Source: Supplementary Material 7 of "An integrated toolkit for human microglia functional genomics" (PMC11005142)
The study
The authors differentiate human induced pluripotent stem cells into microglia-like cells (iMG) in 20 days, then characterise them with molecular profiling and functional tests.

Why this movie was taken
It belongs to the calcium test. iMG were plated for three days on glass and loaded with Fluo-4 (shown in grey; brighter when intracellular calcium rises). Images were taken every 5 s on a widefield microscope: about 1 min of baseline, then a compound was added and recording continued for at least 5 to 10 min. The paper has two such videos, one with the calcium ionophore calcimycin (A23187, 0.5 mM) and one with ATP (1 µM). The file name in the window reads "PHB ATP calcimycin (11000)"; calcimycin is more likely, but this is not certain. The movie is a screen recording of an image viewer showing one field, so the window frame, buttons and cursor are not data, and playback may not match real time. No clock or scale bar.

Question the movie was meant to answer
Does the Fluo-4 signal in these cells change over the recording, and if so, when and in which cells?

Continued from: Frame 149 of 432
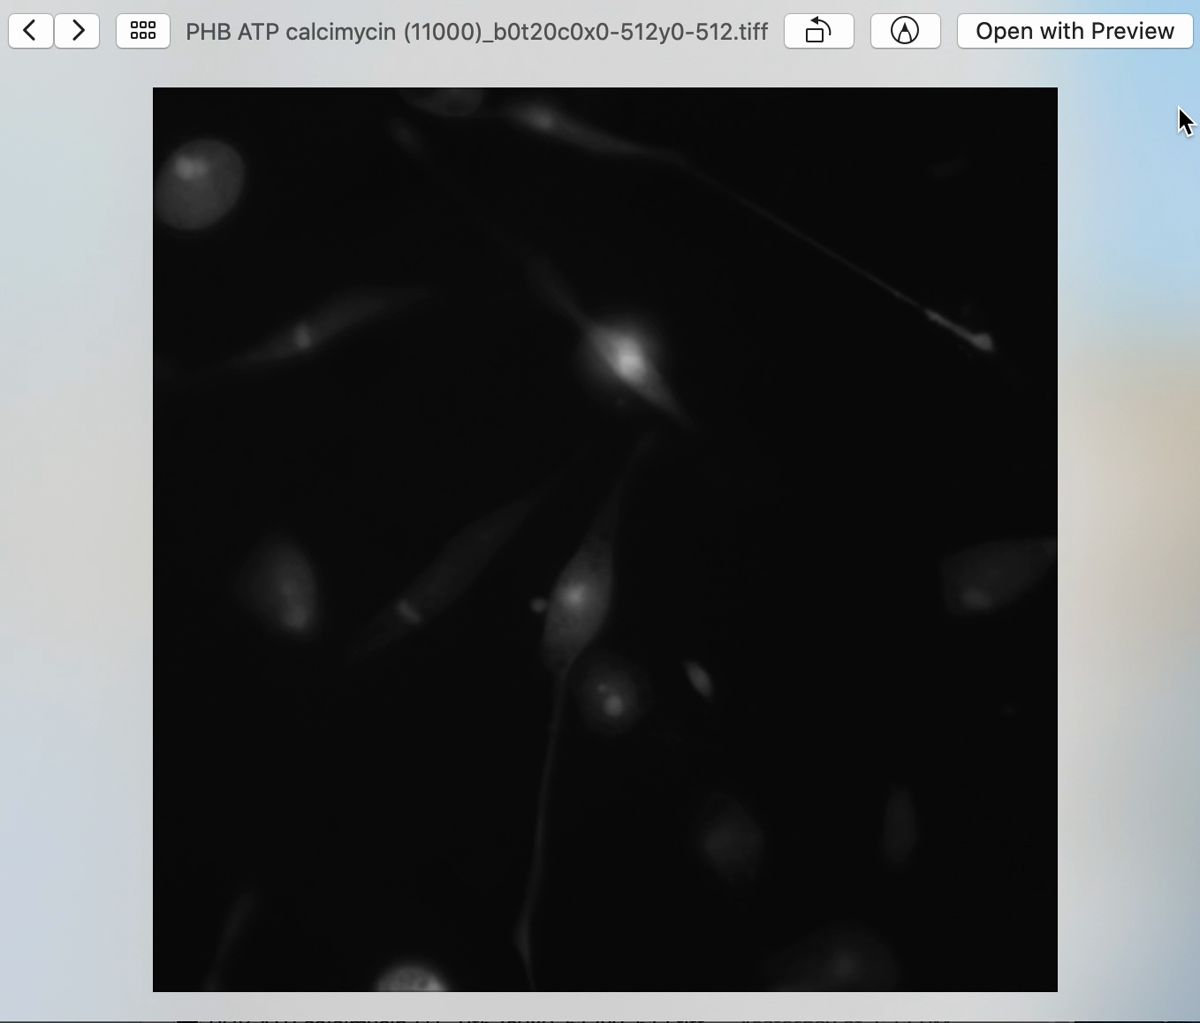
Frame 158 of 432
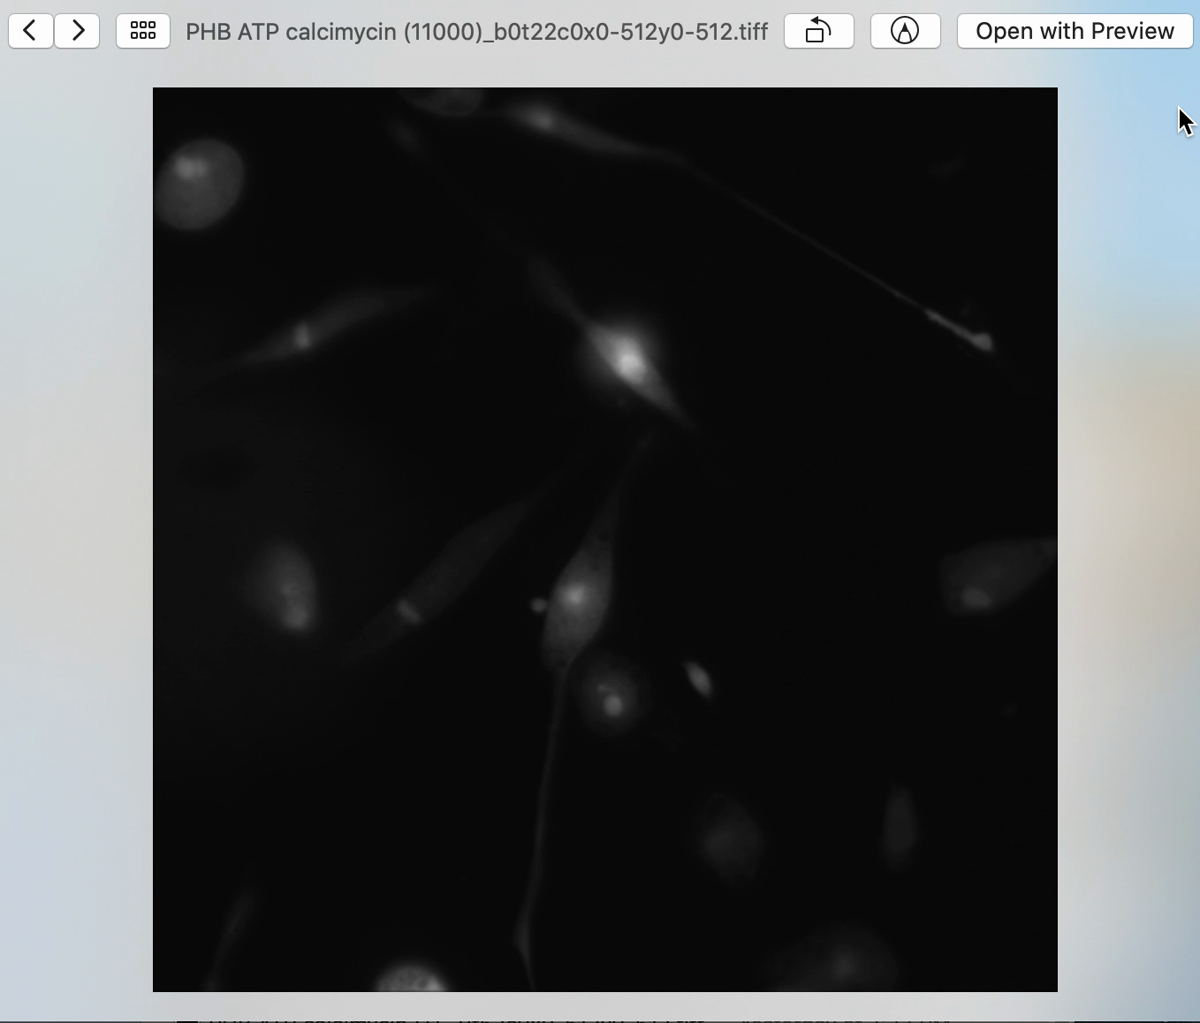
The microglia continue to accumulate calcium from t20 to t22, about 100 to 110 s at the stated interval. The late starters now climb most: Fluo-4 gains about a third in the small bright cell near the long-process cell and about a quarter in the right-hand cell. The upper-centre, long-process and upper-left spindle cells add about 6 to 8%. The dim spindle cell nearly stops, so its entry and removal may briefly be matching.

A broad haze appears around the left-hand cells, much wider than any soma and enclosing a darker patch. Its spread beyond the cell outlines marks out-of-focus fluorescence above the glass, probably a floating dye-loaded cell or debris; a very flat cell is less likely. It adds light to the left rounded cell, so that cell's jump in this interval overstates its calcium. Cells well outside the haze rise too.

Fluid disturbed by adding the compound could have lifted such an object, which would suit an addition shortly before the cells responded, but convection could carry it as well.

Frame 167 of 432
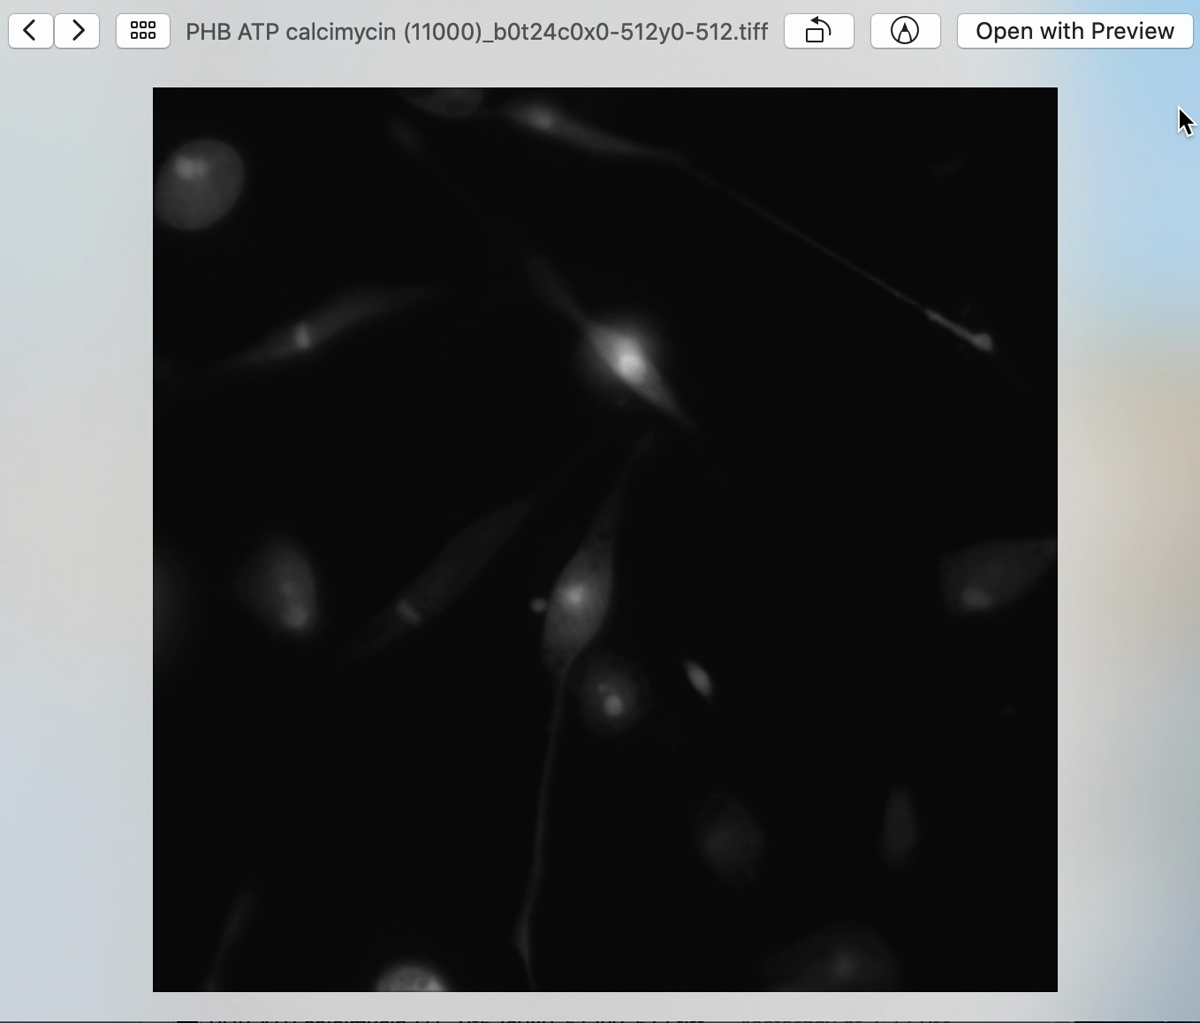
Most microglia go on gaining calcium from t22 to t24, about 110 to 120 s at the stated interval, while the dim spindle cell turns slightly down. Fluo-4 rises about 14% in the upper-left spindle cell, about a tenth in the upper spindle, long-process and right-hand cells, and 5% in the upper-centre cell. The dim spindle cell loses about 5% overall, with a larger drop at its bright spot. Its pumps may be catching up after a rapid early load, for instance once releasable ER calcium runs down.

The haze has gone from between the left-hand cells, and a smaller glow now sits at the edge of the field beside the left rounded cell. Attached cells do not cross such a distance in about 10 s, so this was a loosely attached or floating dye-loaded body above the focal plane. The left rounded cell appears to dim because that extra light has left, so its fall should not be read as calcium clearance.

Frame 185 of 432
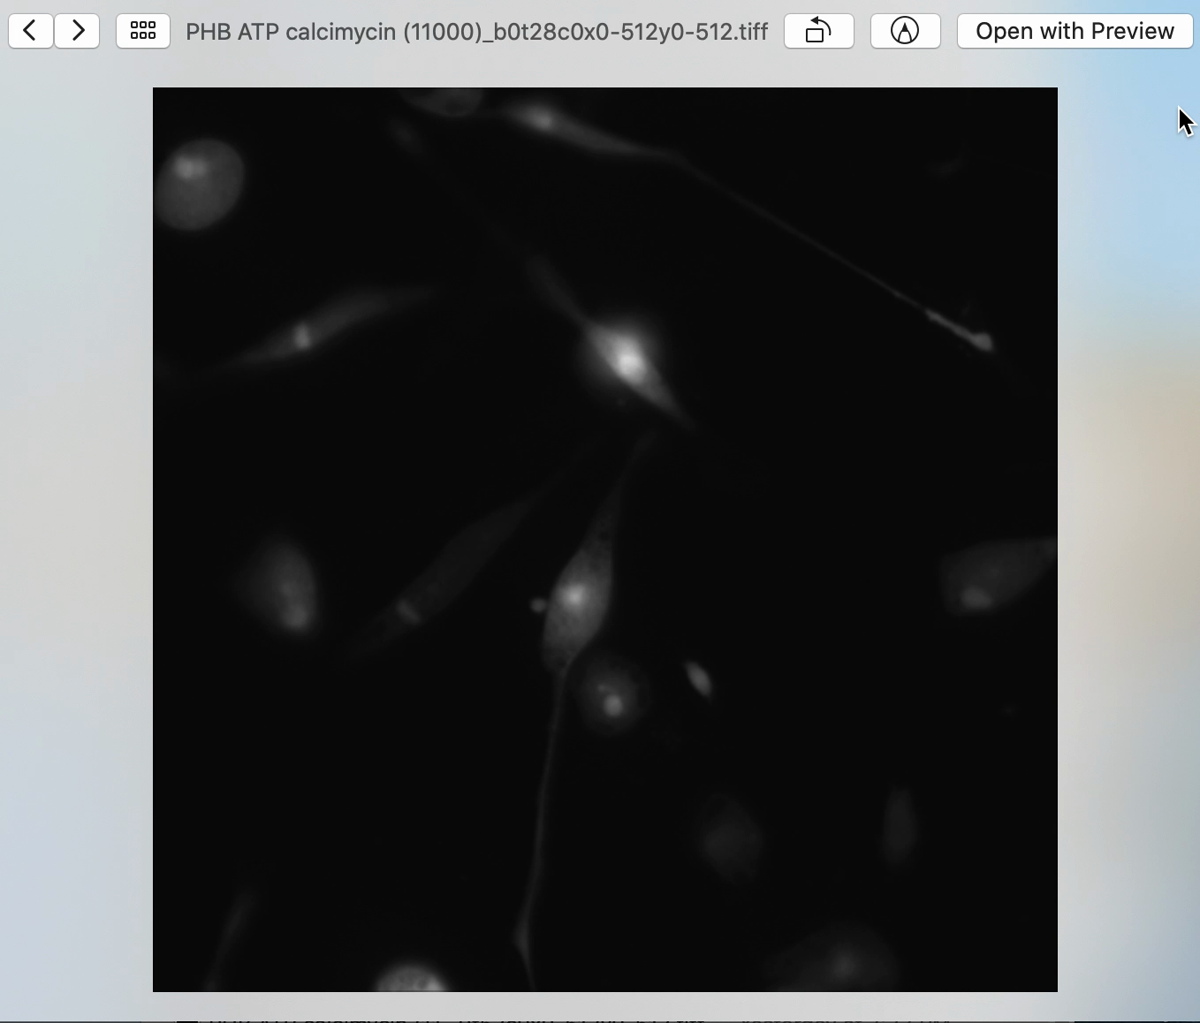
The microglia now split into cells that keep loading calcium and cells that partly recover. From t24 to t28, about 120 to 140 s at the stated interval, Fluo-4 rises about a fifth in the upper spindle cell, about 12% in the long-process and upper-left spindle cells, and 8% in the upper-centre and right-hand cells. The dim spindle cell, the small bright cell and a flat rounded cell lower in the field fall by 5 to 8%, yet remain at two to three times their start.

A rapid first rise followed by a shallow dip suggests two overlapping supplies: an early release from stores that runs down, and a lasting entry that keeps calcium high. Faster pumping after the first load could give the same dip. Purinergic stimulation of human iPSC-derived microglia gives an early sharp peak followed by sustained elevation (PMC12424127), so the shape alone does not identify the compound.

The glow at the field edge has gone by t26, as expected of a floating body drifting away, and the attached cells keep their places.

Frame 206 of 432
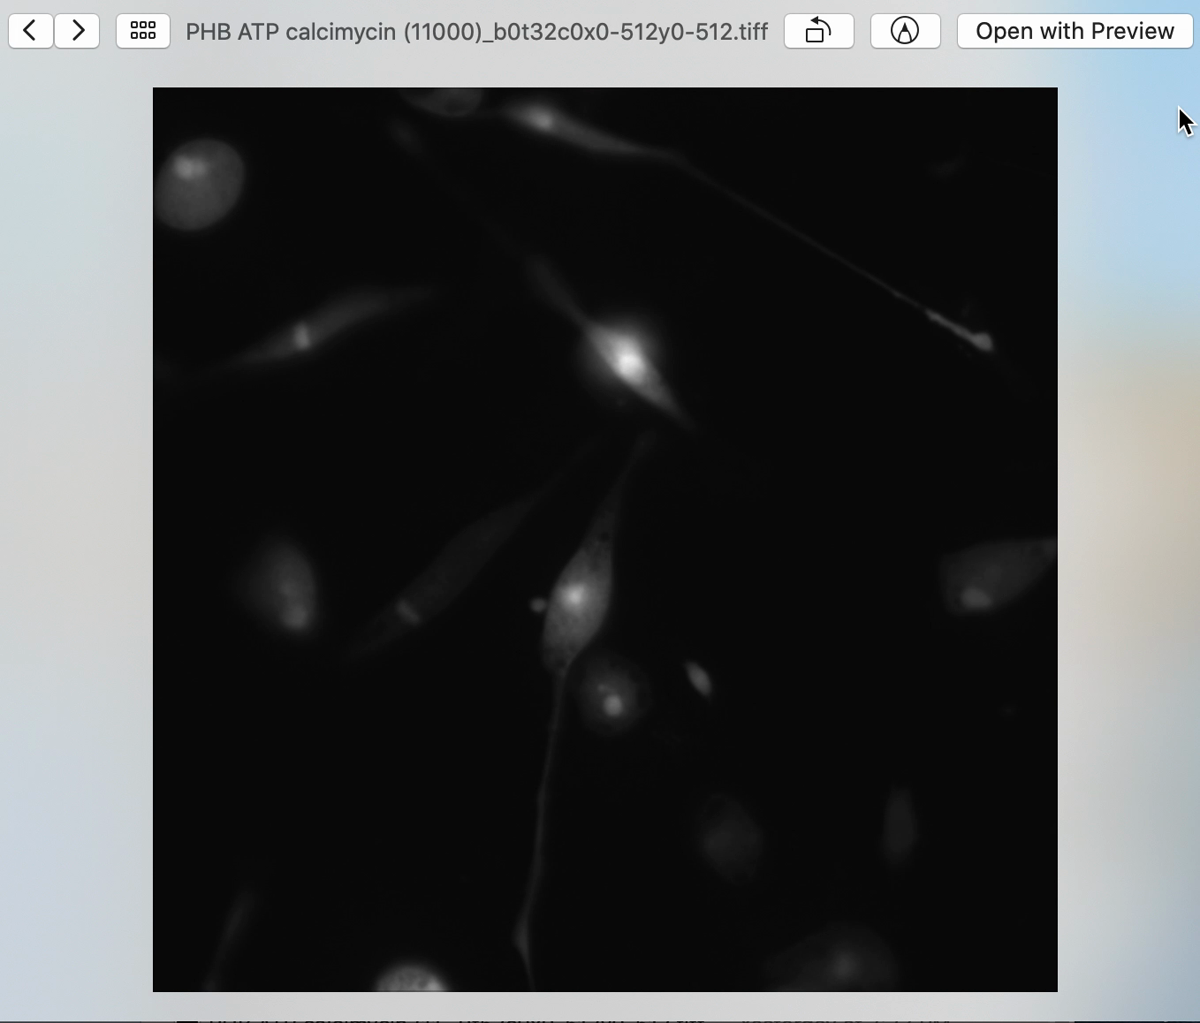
Calcium entry outpaces removal again in almost every microglial cell from t28 to t32, about 140 to 160 s at the stated interval. Fluo-4 gains about 18% in the upper spindle cell, 15% in the right-hand cell, 13% in the long-process cell and 11% in the upper-centre cell. The dim spindle cell and the flat rounded cell reverse their dip and rise by nearly a tenth. The small bright cell still edges down, and the upper-left spindle and left rounded cells rise only slowly.

This steady climb, more than a minute after the response began, argues against a simple receptor transient, which would normally be falling. A lasting leak through membranes, as calcimycin makes, fits better, with store-operated or P2X entry as alternatives.

The long processes are still smooth and the cells have not retracted. The higher calcium has therefore not yet broken down the cytoskeleton enough to alter their shape.

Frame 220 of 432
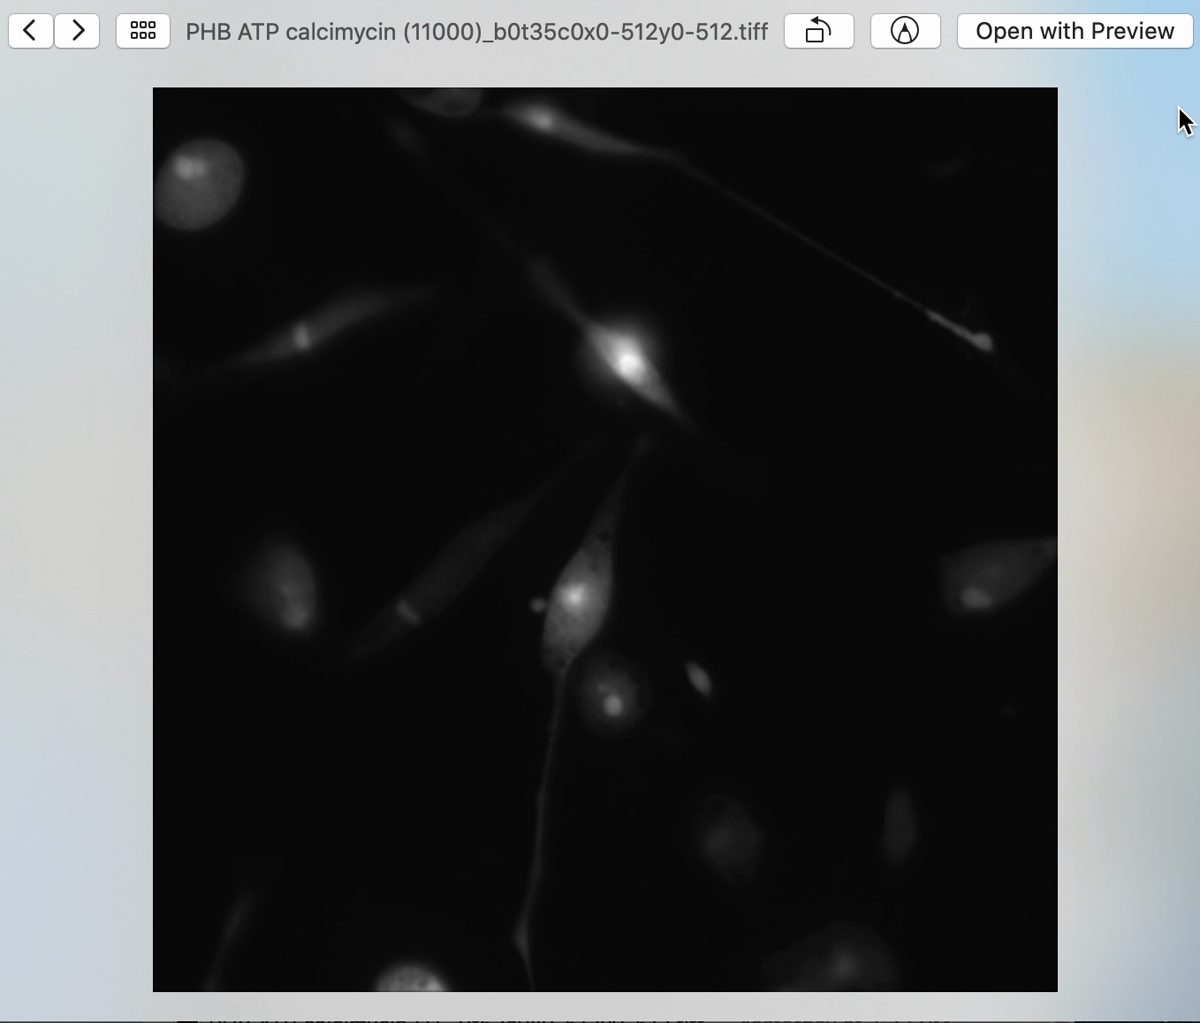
The microglia carry on accumulating calcium from t32 to t35, about 160 to 175 s at the stated interval. Fluo-4 rises by about a tenth in the dim spindle cell, 8 to 9% in the upper spindle, long-process and right-hand cells, and 6% in the upper-centre cell. That cell is now bright enough for its core to reach the top of the display, so its later gains will be under-read. The upper-left spindle cell almost stalls, and the small bright cell levels off.

Most cells rise without any matching change in outline, so the signal tracks calcium in the cytosol and not swelling or movement. The long-process cell still has its dark spots, probably vacuoles or other organelles that exclude the dye, and its cytoplasm brightens around them.

The lower process of that cell becomes very slightly uneven along its length, while the upper cell's long process stays smooth. This is too faint to call damage.

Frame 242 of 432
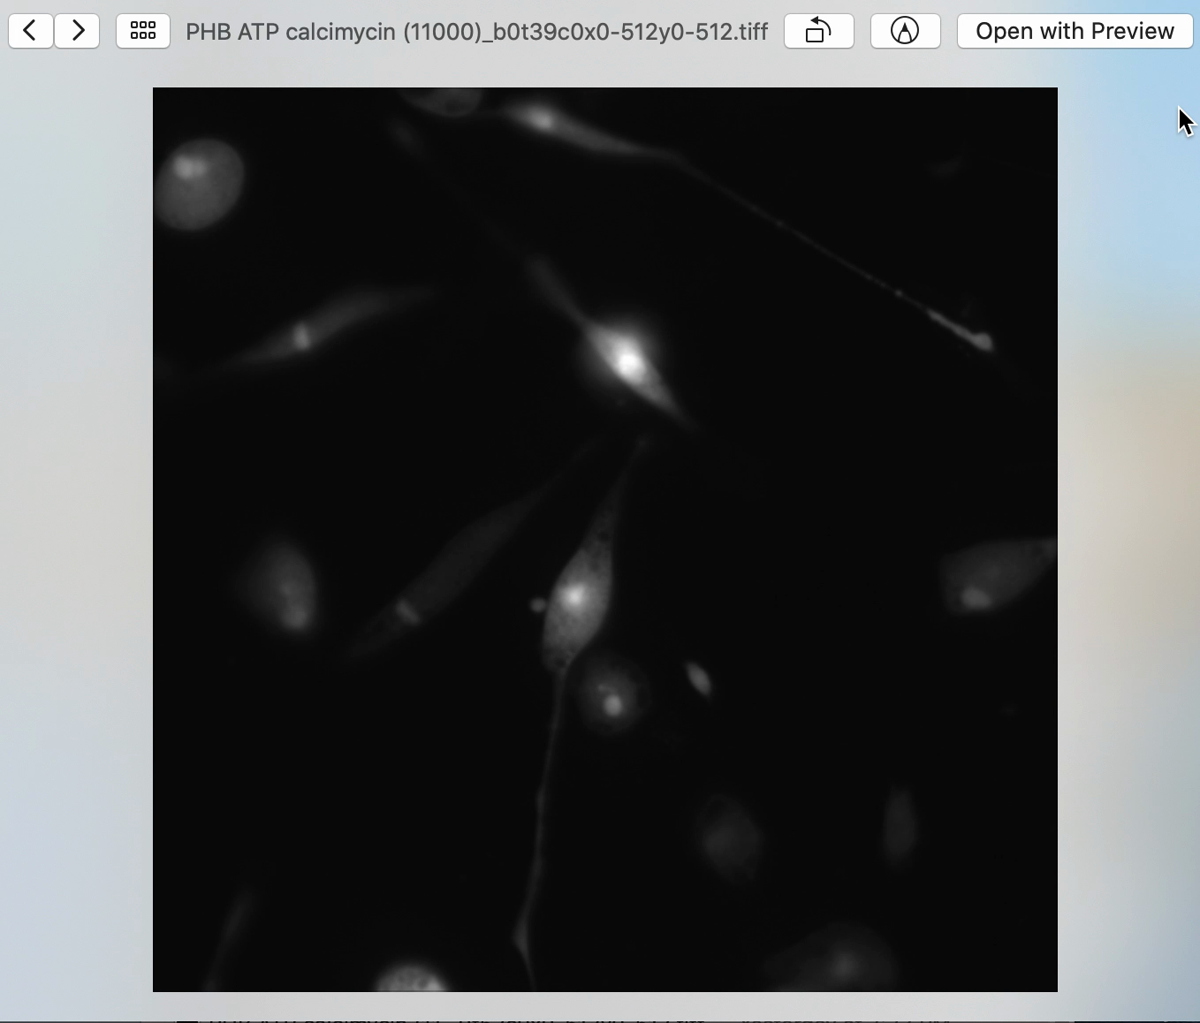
The long process of the upper cell is starting to bead as calcium keeps rising in the cell bodies. From t35 to t39, about 175 to 195 s at the stated interval, this smooth, thin process turns into a row of faint dots, and the lower process of the long-process cell gains slight swellings. Fluo-4 climbs meanwhile by about 14% in the dim spindle cell and 6 to 7% in the upper spindle, long-process and upper-centre cells.

Two separate cells bead at nearly the same time, about a minute and a half after the calcium rise began, so a shared cause is likely. In nerve axons, calcium influx activates the protease calpain, and blocking calpain prevents their swelling and breakage (PMC7614209). A similar weakening of the cytoskeleton is a plausible guess here. Osmotic or light stress could act on both cells too.

The dots stay in place while the mean signal along the lower process hardly changes, so cytoplasm is probably gathering into swellings instead of calcium flaring at separate points.

